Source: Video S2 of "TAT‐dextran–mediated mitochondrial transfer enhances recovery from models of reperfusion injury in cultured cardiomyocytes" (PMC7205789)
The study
The authors work on moving mitochondria into cells under oxidative stress, as a cell-culture model of heart reperfusion injury. They compare adding isolated mitochondria to cells with co-culturing two cell types, where mitochondria may pass from cell to cell.

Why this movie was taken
It is one of a set of time-lapse movies of different conditions. Here human endometrial gland-derived mesenchymal cells (EMCs), pre-treated with hydrogen peroxide, share a dish with untreated mesenchymal cells (MSCs). Mitochondrial DNA is added to the medium as a danger signal (DAMP). By the paper's labelling, EMCs carry mitochondria-targeted GFP (green) and MSCs mitochondria-targeted DsRed (red/orange). Blue appears to mark nuclei; the dye is not stated. Fluorescence is overlaid on a transmitted-light image. Single panel; printed clock from 0 to 22 h 30 min, about 30 min per frame; scale bar 125 µm. The peroxide exposure for this movie is not clearly stated (3 or 6 h elsewhere in the paper).

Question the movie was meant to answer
What happens to each of the two cell types, in shape, contacts, mitochondrial signal and survival, over about a day together?

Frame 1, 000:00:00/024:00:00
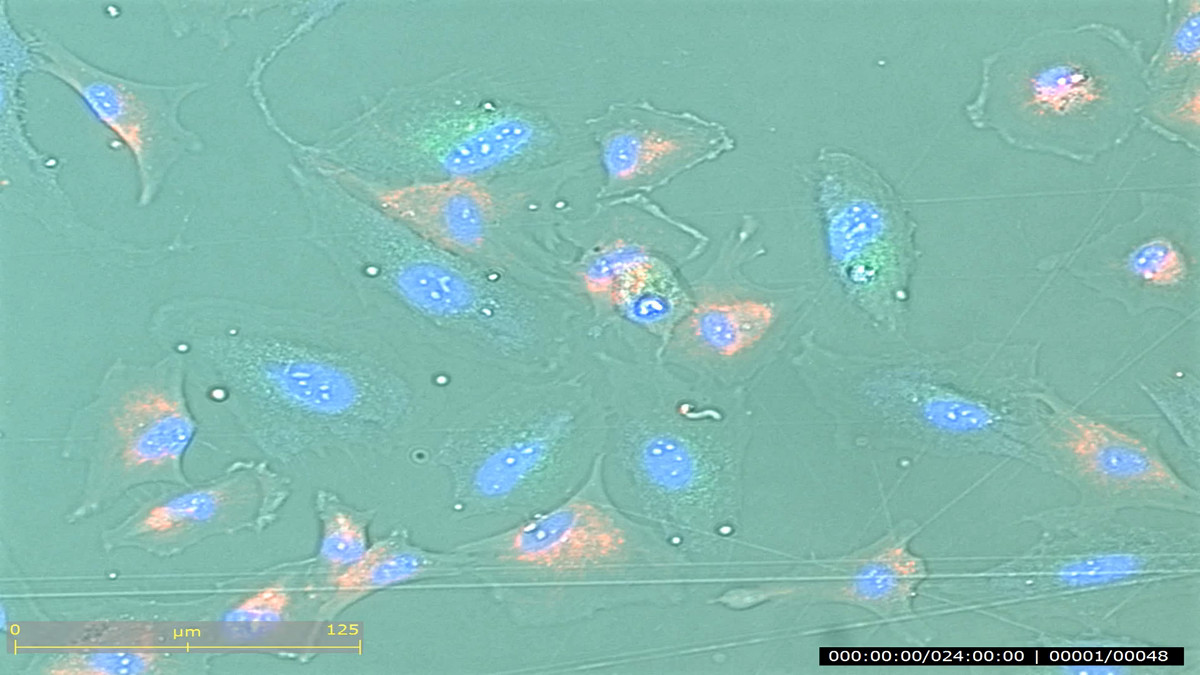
Two stromal cell types share this dish, and the experiment asks whether peroxide-stressed EMCs recover, die or exchange mitochondria with healthy MSCs. Mitochondria normally form a moving network that supplies ATP. Peroxide can depolarise and fragment it, and in other co-cultures MSCs have donated mitochondria through tunnelling nanotubes, vesicles or cell fusion. Free mitochondrial DNA resembles debris from damaged cells and can trigger innate sensors such as TLR9, so here it may alter how either cell type behaves.

At the start, both populations are mostly attached and spread, so the peroxide has not caused wholesale detachment. The EMCs are broad and flat, with nuclei about 30 µm long and prominent, probably nucleolar, spots. Mito-GFP is faint and finely scattered in most of them, which could mean damaged mitochondria or simply weak expression, but two have clearly brighter mito-GFP clustered near the nucleus. The MSCs are smaller, with mito-DsRed packed beside the nucleus, and several extend ruffled edges or thin processes, as migrating cells do.

Most cells still carry one label. The exception is a central cluster, where GFP and DsRed lie together beside a compact, round nucleus. This could be a dying EMC against an MSC, engulfment, or overlap; one frame cannot establish transfer.

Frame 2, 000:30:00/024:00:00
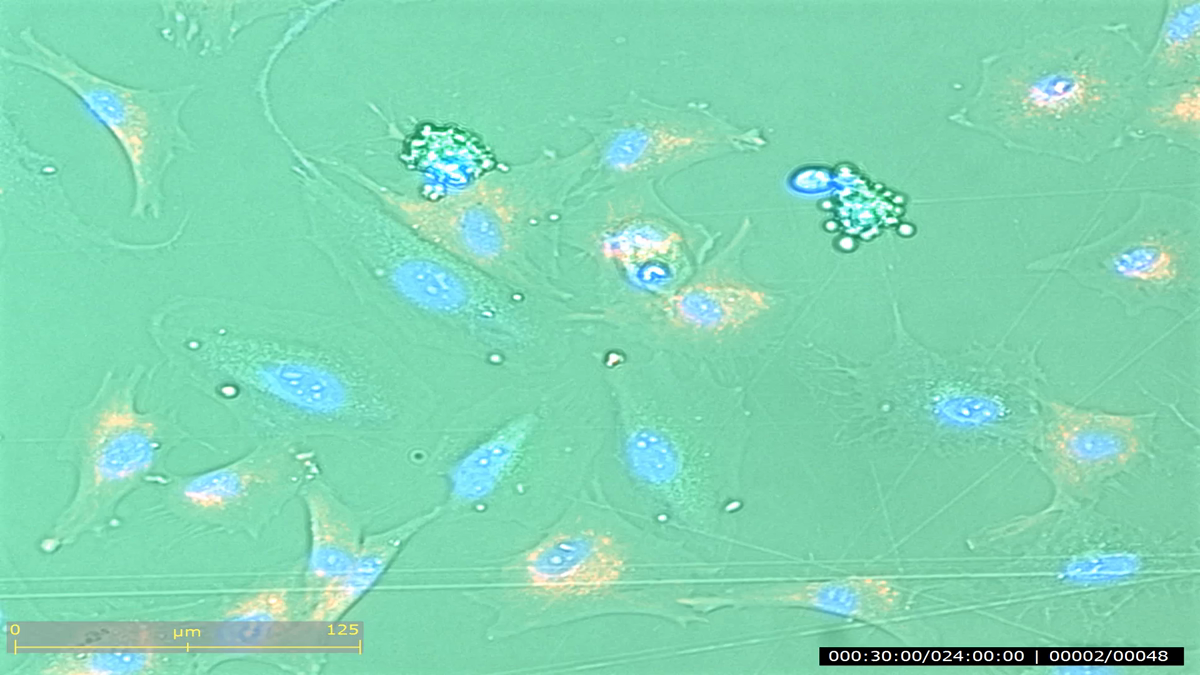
Two peroxide-treated EMCs are dying, each going from flat and attached to a shrunken, heavily blebbed ball within half an hour. This looks like the execution phase of apoptosis, in which caspases typically activate ROCK1, and actomyosin contraction tears the cortex from the membrane and drives blebbing. Caspase activity isn't measured here, so another blebbing death is possible. One cell has a rounded body with nuclear stain pushed to its side, probably condensed chromatin in a large bleb.

These two had the strongest, most clumped mito-GFP, so faint GFP alone does not mark the EMCs closest to death. The other EMCs remain spread, suggesting that cells cross the lethal threshold individually.

The MSCs stay attached and motile, reshaping their edges and processes, including one touching a dying EMC. The central mixed-label cluster persists with its compact nucleus, but transfer remains unproven; the overlay's overall colour shift rules out comparing label brightness.

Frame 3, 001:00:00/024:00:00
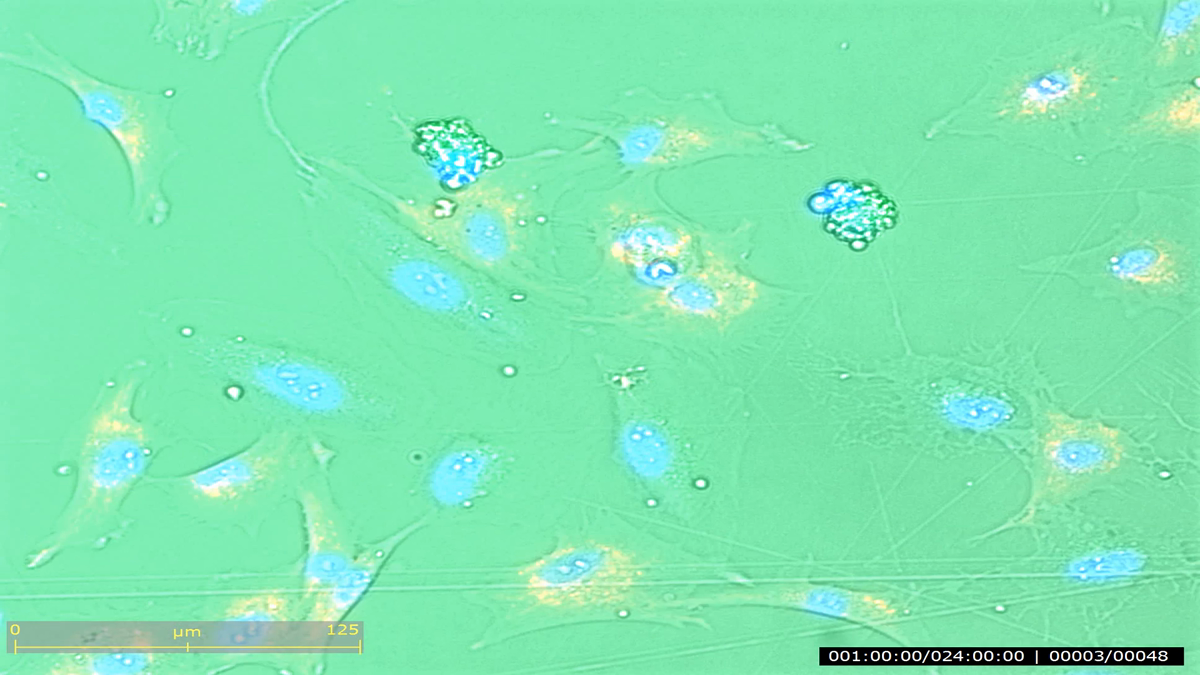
The two dying EMCs stay in the blebbing phase and become more compact. One has drawn its large, nuclear-stained bleb back against the body, which suggests its actomyosin cortex could still contract and that the cell had not simply burst. Blebs typically cycle in minutes, so half-hour sampling misses most of this. The other dying EMC has probably shed an apoptotic body: a small group of blebs jutted toward the adjacent MSC half an hour ago, and a detached clump of similar size now lies there, on or beside that MSC. No further EMC has rounded up.

A surviving EMC has pulled in its pointed end, and its narrow nucleus has become rounder and moved about 9 µm, probably as stretching tension eased. Its apparent contact with a thin process from a neighbouring cell has opened.

The MSCs keep migrating: one extends its front by over 15 µm, while another moves up against the mixed-label cluster's compact nucleus. That could precede engulfment, but no uptake or mitochondrial transfer is visible.

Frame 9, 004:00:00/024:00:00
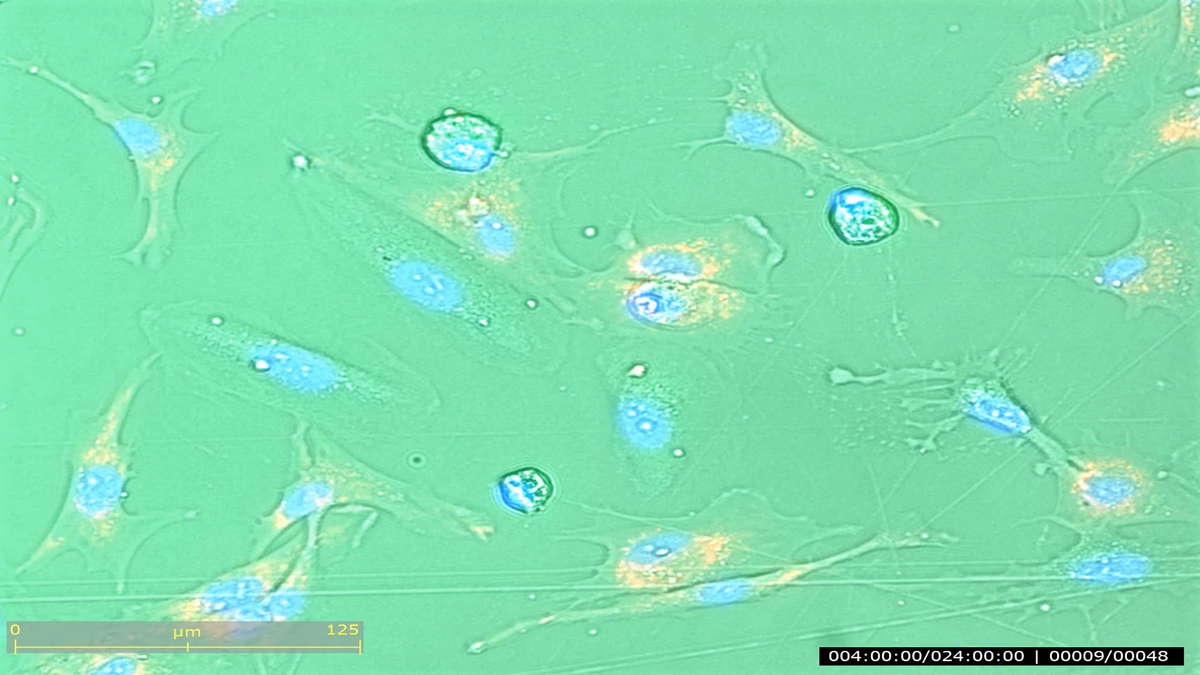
A third EMC dies in this interval, the one whose nucleus had rounded earlier, so that change was probably early loss of adhesion. It stays spread until 2:00, is a blebbing ball by 2:30 and is smooth by 3:30. The first two EMCs also lose their blebs over hours and end as smooth spheres still holding GFP and nuclear stain. Contractile activity has probably stopped, perhaps as ATP ran out; membrane rupture isn't shown.

The clump shed by the uppermost dead EMC is carried over the adjacent MSC by 1:30 and then sits among its mito-DsRed, against the nucleus. This looks like uptake of an apoptotic body, which many non-professional phagocytes can manage, although a fragment stuck on top would look similar.

Another EMC retracts its branched edge into stout arms, one reaching a neighbouring MSC. Whether this is pre-death retraction or a useful contact is unclear, and no label crosses. Other EMCs remain spread.

The MSCs stay motile, one moving roughly 40 µm. In the central cluster, the compact, ring-like nuclear body now travels with one MSC, against its nucleus. This strengthens the case for engulfment of a dead cell, although the body could still lie on top.

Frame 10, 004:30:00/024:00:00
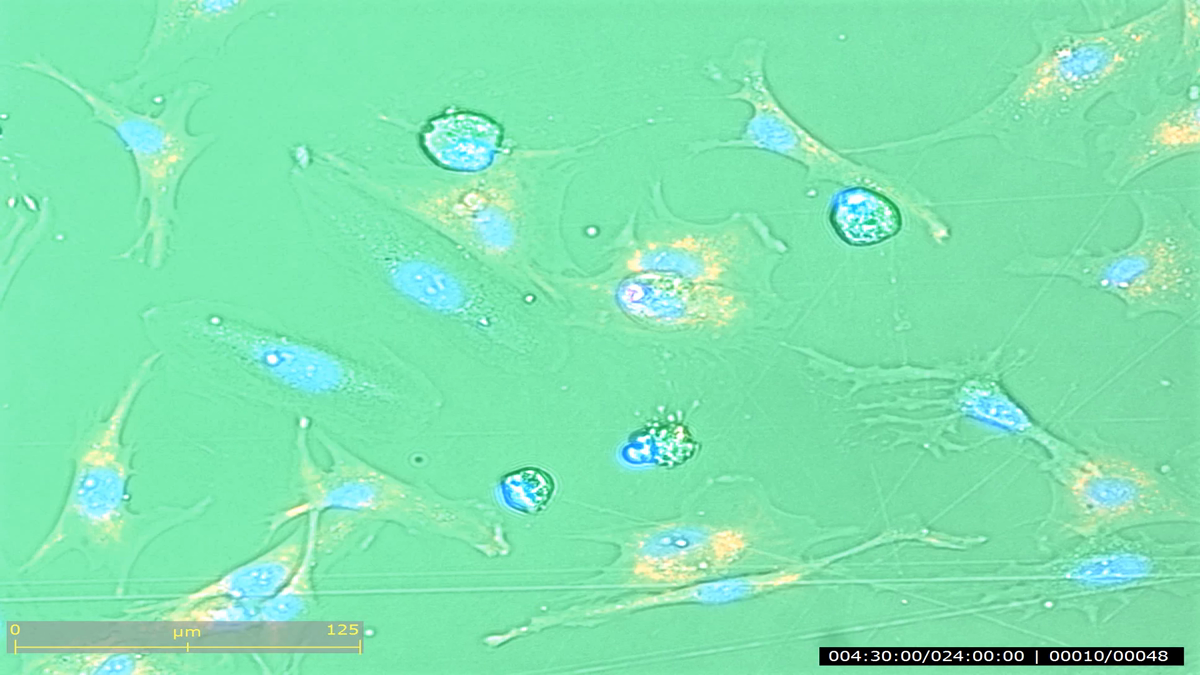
A fourth EMC, below the central cluster, dies within this half hour. At 4:00 it was still flat, with an oval nucleus and clear nucleolus-like spots. It is now a shrunken, blebbing ball with its nuclear stain in a rounded bulge to one side and small beaded fragments or retraction fibres beside it. Again the switch is abrupt, as expected if caspases activate all at once after a long silent period, and a normal-looking nucleus half an hour earlier gave no warning. Its mito-GFP was faint while spread and now looks dense and clumped, partly because the same mitochondria are packed into a thicker cell.

The branched EMC re-extends its edge about 15 µm as thin arms and keeps its contact with the MSC, which weakens the idea that its earlier retraction was the start of death. In the central cluster, a smooth rounded outline now surrounds the compact body and adjoining nucleus. This fits a large engulfed body, or a rounded cell lying on top.

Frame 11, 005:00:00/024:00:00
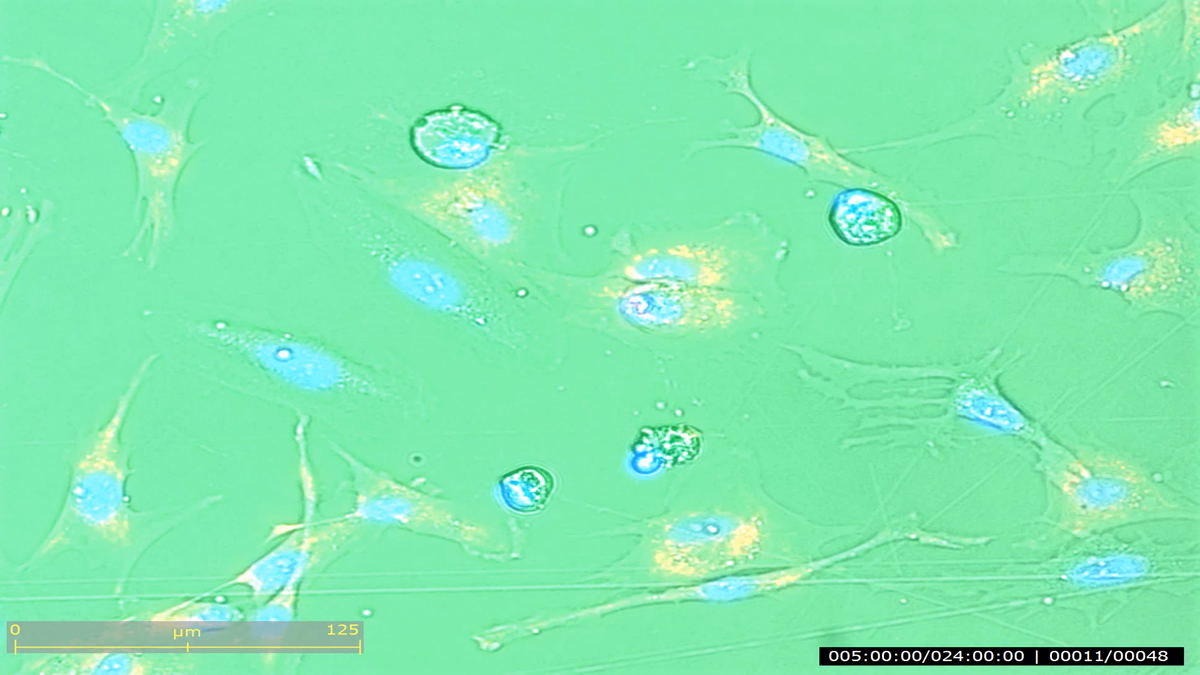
No further EMC enters death in this half hour, so the deaths remain scattered rather than spreading to neighbours. The fourth EMC stays a contracted, blebbed ball with its stained nuclear bulge turned to a new side, so its cortex is probably still active. The uppermost dead EMC looks slightly wider and paler inside, which may be early secondary necrosis, as failing ion pumps let water in, though the change is small.

The branched EMC keeps rebuilding its edge: some of its separate arms now appear joined at their tips around rounded gaps, probably by new actin-driven lamella. Its bridge to the MSC persists, but no label visibly crosses.

The MSCs keep migrating, with two nuclei shifting about 10–15 µm. In the central cluster, the rounded outline has largely faded and a seam separates two DsRed-bearing cells, while the compact body stays over the lower nucleus. This weakens the outline as evidence for a large engulfed body, although focus may contribute.

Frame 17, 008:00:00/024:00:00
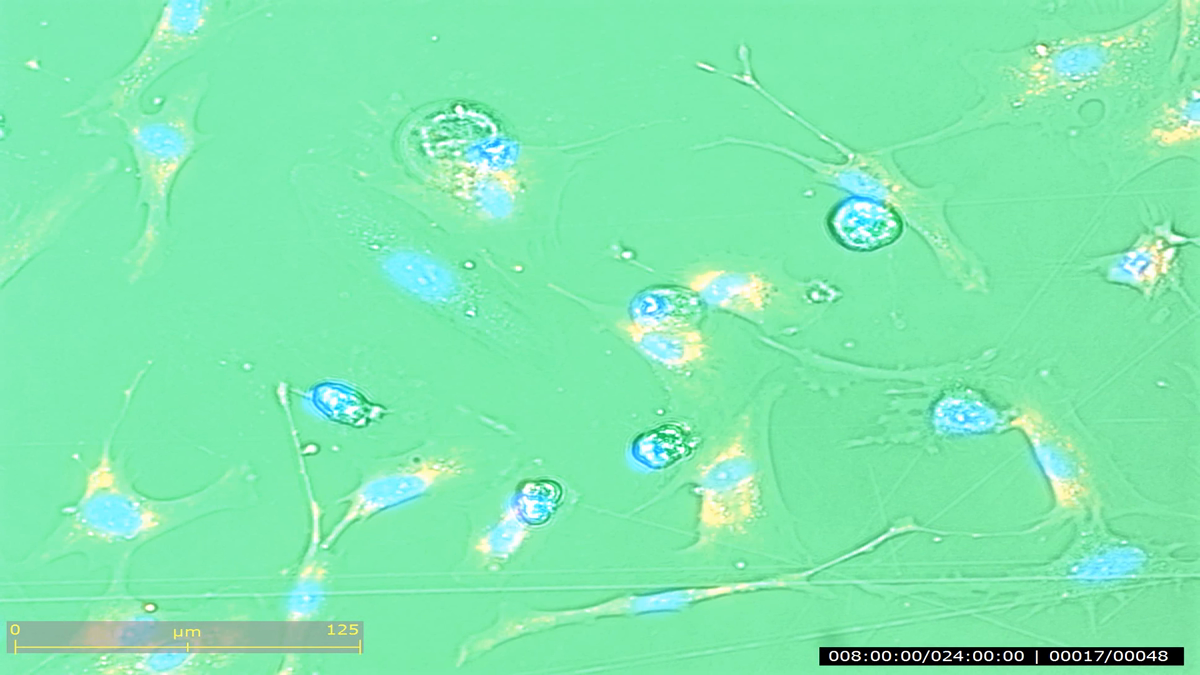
A fifth EMC dies by 5:30: its flat, attached body becomes a blebbing ball, then by 6:30 a smoother body with a short tail. The uppermost dead EMC has gone further. From 6:00 a pale outer contour balloons around it and its nuclear stain condenses to one side, strengthening the case for secondary necrosis, in which water enters as ion pumps and membrane fail. A neighbouring flat EMC stays spread, so survival still varies cell by cell.

The branched EMC loses or thins its shorter arms by 8:00 but keeps its long one, and its nucleus rounds, so death is possible but not clear. A spindle-shaped MSC grows a thin process that reaches the branched EMC's partner and the flat EMC below by about 6:30. This is the right geometry for a nanotube-like route, but no DsRed appears in the EMC. An MSC at the far right, spread at 7:30, is abruptly contracted and spiky by 8:00. This is probably early death, though rounding for division isn't excluded.

A small MSC crawls to the third dead EMC by 6:30 and stays pressed against it, perhaps beginning to clear it. In the central cluster, both MSCs slide away from the compact body. By 8:00 it is a separate, rounded, GFP-bearing dead EMC between them, so overlap now explains the mixed labels better than engulfment.

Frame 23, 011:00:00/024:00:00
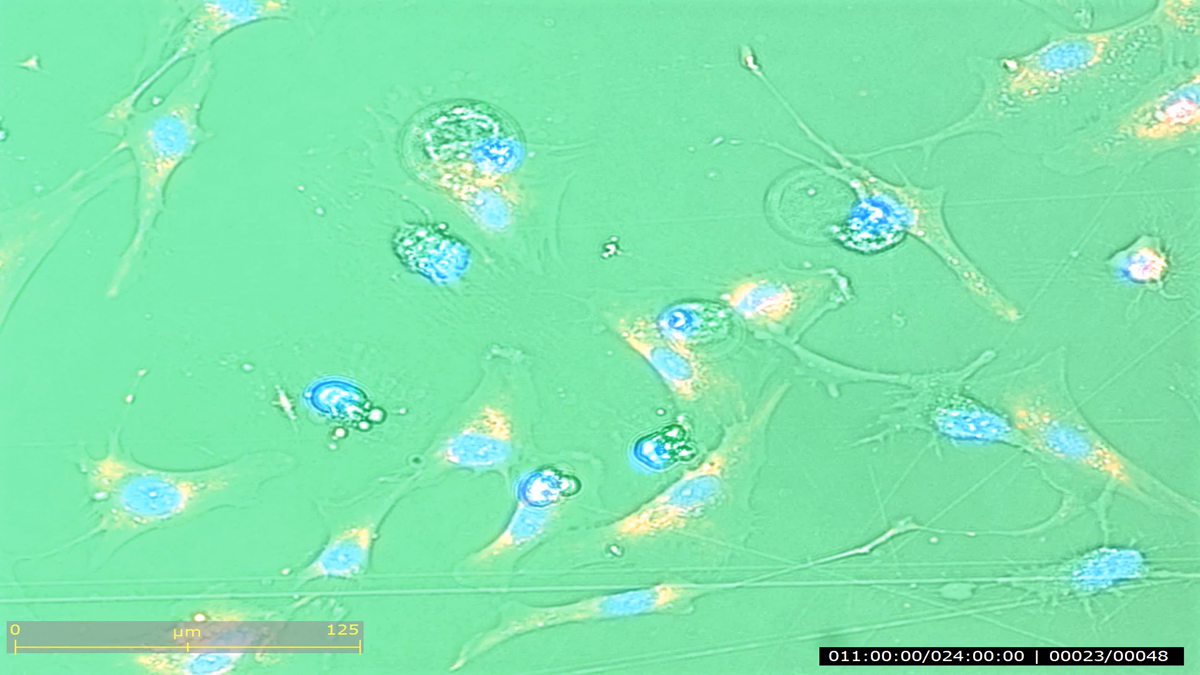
A sixth EMC dies: the flat cell beside the uppermost dead one is still spread at 9:00, pulls in to a granular remnant by 9:30 and is a blebbing ball by 10:00. Deaths are still arriving one at a time, many hours after the stress, so cells probably carry sublethal damage until each crosses its own threshold.

The other of the first two dead EMCs, which lies alongside a long MSC, swells abruptly by 8:30, when a large clear bubble balloons from it, leaving granular contents and nuclear stain to one side. This suggests secondary necrosis, with membrane detaching as water enters; the MSC hasn't visibly cleared it.

The contracted far-right MSC partly re-spreads by 9:00–9:30, then rounds up by 10:00 without producing daughters. This favours failing adhesion or death over division.

The branched EMC stays attached and its nucleus lengthens again, weakening my suggestion of imminent death. The EMC below it withdraws to a spiky outline but sends up an arm that meets both the spindle MSC's long process and the partner MSC, forming a three-way junction. Other MSCs keep crawling, one about 35 µm; no transfer is visible.

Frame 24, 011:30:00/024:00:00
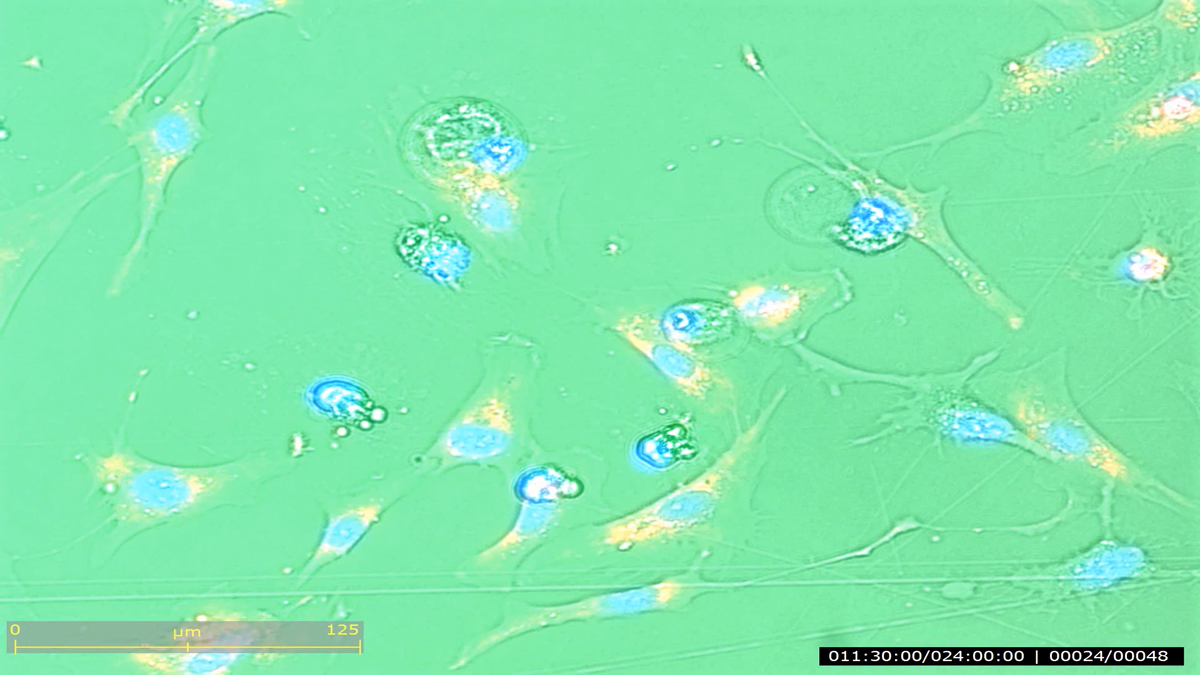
No new death appears in this half hour, and the clearest change is in the far-right MSC, which sends out long, branching thin processes around a still-compact body. A dead cell could leave retraction fibres but would not be expected to extend new processes, so this cell is probably alive and trying to reattach. That weakens my earlier leaning toward death.

The branched EMC also stays active. Its nucleus shifts a few micrometres toward the neighbouring MSC, and its end beside that cell thickens into a wedge. The three-way junction below has loosened: the spindle MSC's long process now ends just short of the lower EMC's arm, which still reaches the partner MSC. These contacts are therefore remodelling, but neither mitochondrial label visibly crosses.

The MSC pressed against the swollen dead EMC now shows small ring-like vesicles in its long process, possibly macropinosomes or engulfed debris. The dead EMC is not visibly smaller, and its swollen envelope holds its size, suggesting that swelling has stalled. Other MSCs continue slow crawling, one by about 9 µm.

